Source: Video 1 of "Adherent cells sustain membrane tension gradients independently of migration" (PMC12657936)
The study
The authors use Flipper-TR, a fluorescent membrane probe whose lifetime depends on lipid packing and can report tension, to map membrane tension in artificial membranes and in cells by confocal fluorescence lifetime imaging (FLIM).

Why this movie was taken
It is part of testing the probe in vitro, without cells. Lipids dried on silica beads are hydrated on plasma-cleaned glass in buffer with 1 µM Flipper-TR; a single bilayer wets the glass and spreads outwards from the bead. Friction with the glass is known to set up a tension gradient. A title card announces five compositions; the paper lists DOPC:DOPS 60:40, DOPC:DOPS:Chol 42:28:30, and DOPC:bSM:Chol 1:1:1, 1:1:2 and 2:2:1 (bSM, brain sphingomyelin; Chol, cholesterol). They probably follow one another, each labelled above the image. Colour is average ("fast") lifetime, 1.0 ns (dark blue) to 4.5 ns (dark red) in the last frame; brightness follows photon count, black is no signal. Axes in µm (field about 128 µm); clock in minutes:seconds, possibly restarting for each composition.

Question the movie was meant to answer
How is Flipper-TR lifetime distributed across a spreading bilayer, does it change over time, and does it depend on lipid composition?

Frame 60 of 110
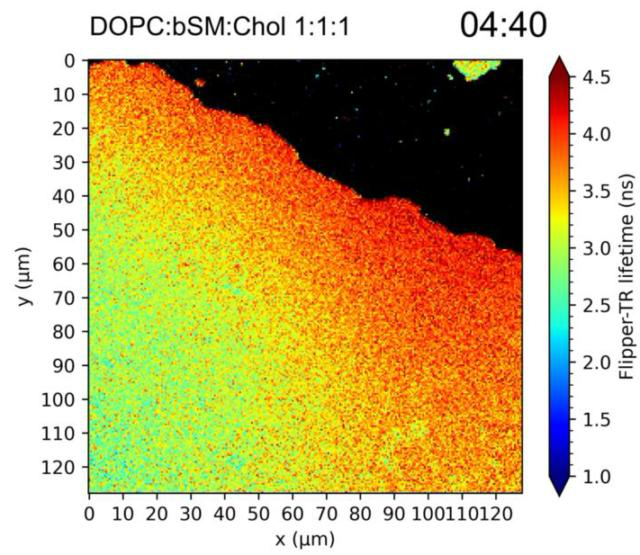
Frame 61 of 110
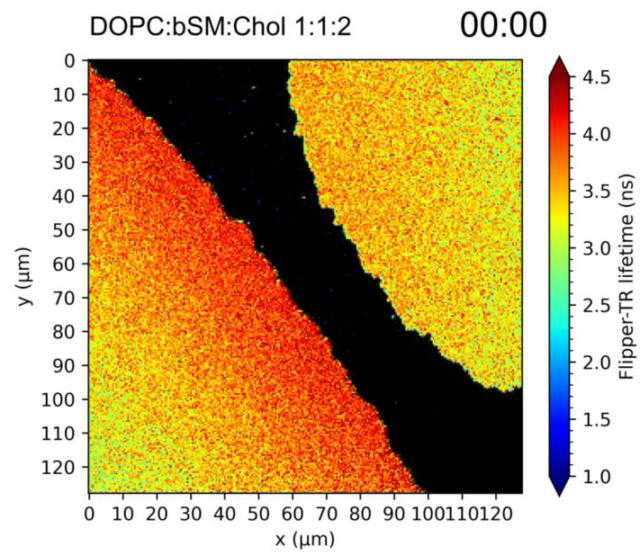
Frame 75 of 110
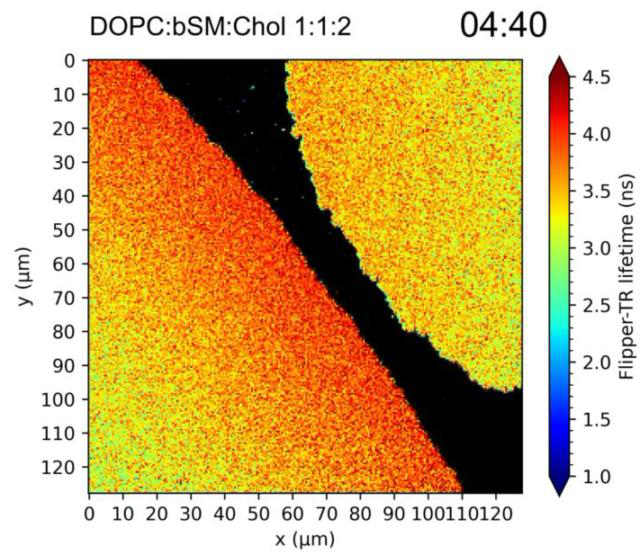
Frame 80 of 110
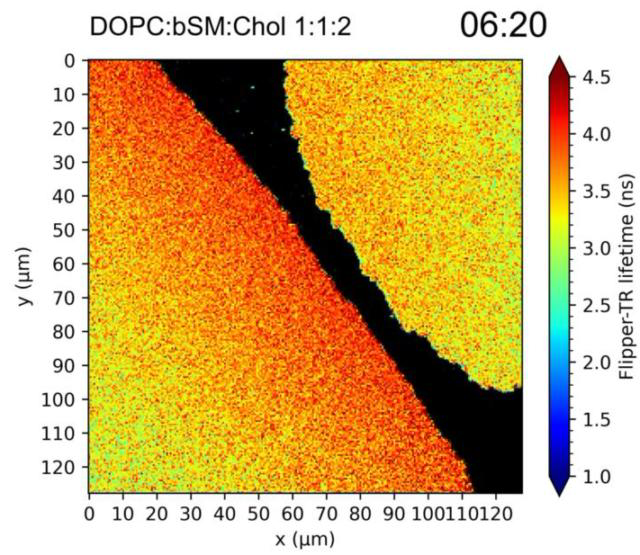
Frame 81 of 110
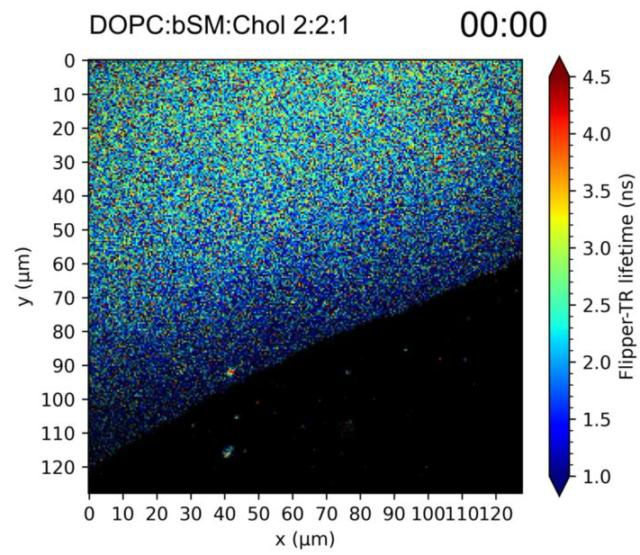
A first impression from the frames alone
Neighbouring sheets of the same nominal mixture differ by about 0.5 ns, and only the moving one has a long-lifetime edge. Frames: the advancing sheet reads about 4 ns behind its front. The nearly stalled sheet reads about 3.5 ns behind its edge, with a much flatter gradient. Deep inside, both approach about 3.2 ns. Probe, imaging and nominal composition are shared. Inference: motion, and therefore frictional tension, probably sets the edge packing. The convergence of the interiors argues against a large difference in bulk composition. This is the best internal control in the movie, but it is a single pair.

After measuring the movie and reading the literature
Moving membrane edge reads higher than stalled neighbour
In one pair of facing membrane sheets made from the same lipid mixture, the spreading one reads about 0.4-0.5 ns higher at its edge than the almost stopped one, which fits the paper's own plots but cannot by itself prove that motion is the cause.

Two sheets of DOPC:bSM:Chol 1:1:2 face each other across bare glass. One spreads at 2.3 slowing to 1.8 µm/min; the other creeps at about 0.13 µm/min while specks in the gap stay put. Behind its edge the fast sheet reads 3.99 to 3.95 ns, the slow one 3.51. The difference appears in all 24 band comparisons and all 6 same-column strips, but these come from one pair. The observation is confirmed, with amendments: the gap narrows to 0.4 ns, the slow edge varies by about 0.25 ns along its length, and the interiors match only roughly.

Whether motion causes the difference is untested here. That would need many patches, one patch followed into arrest, and measured composition. The ordinary explanation remains best, at about 60%: friction during spreading sustains a tension gradient, tension raises order in this mixture, and the front's long lifetime fades as it slows. In the moving sheet, edge lifetime and slope fall with speed (r=0.93 and 0.98), though everything drifts together in a single event.

Several measurements count against a simple speed rule. Extending the moving sheet's trend to the slow sheet's speed predicts an edge of 3.75 ns, so accounts for only about half of the gap; it also predicts a lower slope than is measured. Along single fronts, local speed hardly predicts edge lifetime (r=0.23 and 0.33). A difference between beads, about 30%, remains possible. In the other mixtures, 2:2:1 flattens as it slows, with opposite sign, but DOPC:DOPS barely does. A tiny static fragment beside the 1:1:1 front reads lower, but may be debris.

The paper largely has the result. Fig. 1b prints this field, the text says only expanding bilayers show gradients, Fig. 1f plots speed against slope, and Supplementary Fig. 1b follows one 1:1:2 patch as it slows. I found no comparison of these two sheets there, nor another Flipper-TR study of spreading bilayers in my searches; the source is the only paper I opened.

What is left is small. The slow sheet keeps 25-45% of its neighbour's gradient at 6% of the speed, unchanged over 6 min and running along image x. That could be composition left by earlier flow, but uneven illumination or an off-axis source would look similar. Following one sheet long after complete arrest would decide.

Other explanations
Difference between beads (actual composition, probe loading, wetting, age): about 30% as main or equal cause. Same nominal mixture and roughly matched interiors argue against a large bulk difference, but n is one pair, sources are unseen, and speed extrapolation leaves about half of the gap unexplained.

Tension-driven lipid sorting left over from past flow: overlaps with the best explanation. DOPE-atto647 is depleted at 1:1:1 and 1:1:2 fronts in Supp. Fig. 1a. The slow sheet's unrelaxed gradient would fit but does not show it.

Field or illumination artefact: about 5% as cause of the edge difference, because it persists in the same image columns (6 of 6 strips) and across 24-60 µm separations. It may well contribute to the slow sheet's x-directed gradient: dark pixels rise from 3.6% to 6.8% towards the right frame edge. The 1:1:1 field has the opposite x trend, so a fixed lifetime bias cannot be the sole source.

Colour decoding, brightness or drift: rejected for the edge difference. Two decodings agree and specks are static; displayed brightness is nearly equal (234 and 232), but the display clips counts, so probe density is unknown.

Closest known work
PMC12657936 (source; the only paper opened): same field in Fig. 1b, and the same speed-gradient dependence over many bilayer time points. Left as new: only the direct comparison of the two sheets, one pair, with no new mechanism.

References 1, 29 (Raedler et al., cited there for tension gradients and tracer sorting in spreading bilayers) and 28 (cited for tension-induced segregation and linear lifetime response): not opened; known to me here only through the source's account.

Searches returned no other paper on Flipper-TR in spreading bilayers. PMC12922593, PMC6333237 and PMC10926104 were seen only as search openings. The search covers titles and abstracts in the open part of PMC, so absence there is weak evidence.

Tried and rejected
Segmentation in a check failed (border label) and was redone in a check. Correlation of speed with edge lifetime within the slow sheet (0.66) discarded: speeds are at pixel resolution and follow field position. Edge lifetime against local speed along moving fronts: weak (0.23, 0.33), against the simple rule. Proportional slope and speed across the pair: fails, since slope/speed is about 0.005 in the moving sheet and 0.023 in the slow one. Fixed field bias as sole cause: not supported. Other mixtures (dim and less reliably decoded): 2:2:1 has the opposite sign and its 2-12 to 42-52 µm difference falls from 0.46 to 0.35 ns as speed falls from about 2.9 to 1.7 µm/min; DOPC:DOPS barely flattens (0.25 to 0.24 ns) while speed falls from about 0.98 to 0.80, so it gives no real support.

